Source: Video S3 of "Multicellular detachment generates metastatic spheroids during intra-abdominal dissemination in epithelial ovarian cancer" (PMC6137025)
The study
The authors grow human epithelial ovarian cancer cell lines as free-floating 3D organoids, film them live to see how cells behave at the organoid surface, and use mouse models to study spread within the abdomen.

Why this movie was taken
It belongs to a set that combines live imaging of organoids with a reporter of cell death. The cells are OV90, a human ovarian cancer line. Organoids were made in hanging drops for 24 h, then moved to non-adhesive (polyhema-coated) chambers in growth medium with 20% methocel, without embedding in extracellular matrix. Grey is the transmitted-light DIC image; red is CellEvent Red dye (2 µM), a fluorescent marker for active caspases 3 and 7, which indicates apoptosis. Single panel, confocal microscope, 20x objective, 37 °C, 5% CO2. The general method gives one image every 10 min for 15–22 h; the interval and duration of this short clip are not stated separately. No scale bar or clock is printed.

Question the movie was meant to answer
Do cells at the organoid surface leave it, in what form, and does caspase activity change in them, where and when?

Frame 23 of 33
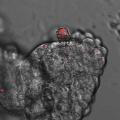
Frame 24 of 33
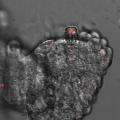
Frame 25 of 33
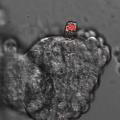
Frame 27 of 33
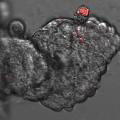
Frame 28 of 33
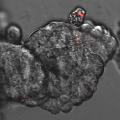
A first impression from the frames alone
A second cell apparently emerges into a smooth sphere without detectable caspase activity. Seen: in frame 21 a rounded cell lies within the neighbouring lobe's edge. A blurred dome stands there in frames 23-26, and a sharply bounded, smooth sphere sits on or just above the surface in frames 27-33, unlabelled throughout. It stays smooth while the labelled cell turns granular. Inference: this could be a viable extruding cell, a mitotic cell, or a free cell that settled there. It is an internal contrast to the dying cell and the best candidate here for departure without executioner activation. Focus improves over the same interval, so the emergence may be partly optical.

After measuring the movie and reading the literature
Unlabelled round cell; its emergence is unproven
One smooth round cell with no visible death signal sits beside a tumour organoid, but the organoid shifts just as the cell comes clear of the surface, so the movie cannot tell whether it came out or was merely brought into profile.

Ovarian cancer cells are shed from the tumour surface, and it matters whether a lone cell leaves alive or dying. The first reader saw, beside a dying labelled cell, a second cell apparently emerging from the neighbouring lobe as a smooth, unlabelled sphere.

What cannot be decided comes first. One optical plane without membrane, nuclear or viability labels cannot show where this cell came from, whether it is alive, or whether it is dividing.

The sphere is real: one cell, in one movie, about 13 µm wide by an approximate scale, with no displayed red in 10 of 10 frames. Absence of red is weaker than it looks. The known dying cell reads exactly zero in frame 32 and near zero in frames 30-31, then 36 in frame 33. Ten zeros in a row argue against a strongly positive cell, but do not prove caspase inactive.

The emergence is unproven. The organoid jumps by about 14 px between frames 26 and 27 and changes pose, just when the sphere comes clear of the lobe. Its distance from the cleft does not grow: about 16 px in frames 23-26 and 13-17.5 px in frames 27-33. Blurred round bodies are present in that lobe from frame 1, so a rounded cell need not be new.

Other measurements speak against dismissing it as a focus artefact. A first sign of sudden focusing came from a fixed box and vanished when the box followed the lobe (32.3 to 33.0). The lobe edge towards the cleft sharpened gradually, not in a step. Only the edge directly beneath the sphere sharpened abruptly, from 7 to 47, which either real separation or a change of viewing angle would produce. There is also a 5 px outward shift in frames 21-24, although the frame 21 body looks larger and may be another cell.

I favour an already rounded cell brought into profile by organoid movement (about 50%), over a live departing cell (about 25%) or a settled free cell (about 14%). A z-stack with membrane and nuclear labels would decide.

Video S4 shows a clearer rise of a rounded cell with the edge in focus, in the authors' collective-detachment movie. The source paper already scores 11% of OV90 single detachments as alive (Fig. 3b), and live, caspase-negative extrusion is known elsewhere (PMC6224566). Nothing new is established: one correctly seen cell, with an origin that this movie cannot settle.

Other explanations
1. Viable single cell leaving the lobe (about 25%). For: outward shift in frames 21-24, edge clearing only beneath the sphere at 27, no red in 10 of 10 frames. Against: no gain in cleft distance from 23 to 33, no stalk, no release, viability untested, coincident organoid jump.
2. Free or loosely attached cell settled against the lobe (about 14%). For: debris and clumps cross the field (frames 5-8); dark gap under the sphere. Against: it moves with the organoid for 10 frames.
3. Mitotic rounding (about 6%). For: round, smooth, bar-like feature in frame 21. Against: no division over 10 frames (about 90 min if 10 min per frame, interval inferred); frame 21 body may be a different cell.
4. Apoptotic cell missed by clipping or optical section (about 5%). For: known positive reads 0.0 in frame 32. Against: ten zeros in a row, no fragmentation.

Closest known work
PMC6137025 (opened; source, nearest): same cells, reporter and assay; already scores 11% of OV90 single detachments as alive. Differs: this sphere is not described. Left as new: nothing beyond one unmarked, unproven example.
PMC9977464 (opened, keyword passages): ovarian collective-detachment model; higher live fraction in spheroids than single cells by calcein/ethidium. Differs: endpoint staining, no live caspase imaging of surface departure in the passages read.
PMC6224566 (opened, keyword passages): vSrc cells in zebrafish extrude at mitotic entry, cleaved-Caspase-3 negative before and after. Differs: embryo epithelium, separation demonstrated.
PMC11378474 (seen in search only): review of live extrusion under crowding.

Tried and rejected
My first reading, an abrupt focus step at frames 26-27, was rejected: it rested on a fixed measuring box, and a box moving with the lobe shows no step. An unconstrained circle search locked onto texture. Automatic tracking of the blurred companion body failed in several frames and is not used. Texture SD did not separate smooth from granular. The strip left of the sphere has only 2-9 columns and is weak evidence. Linking the sphere to a particular round body in frames 1-20 could not be done safely. No division, fragmentation or release was seen up to frame 33.

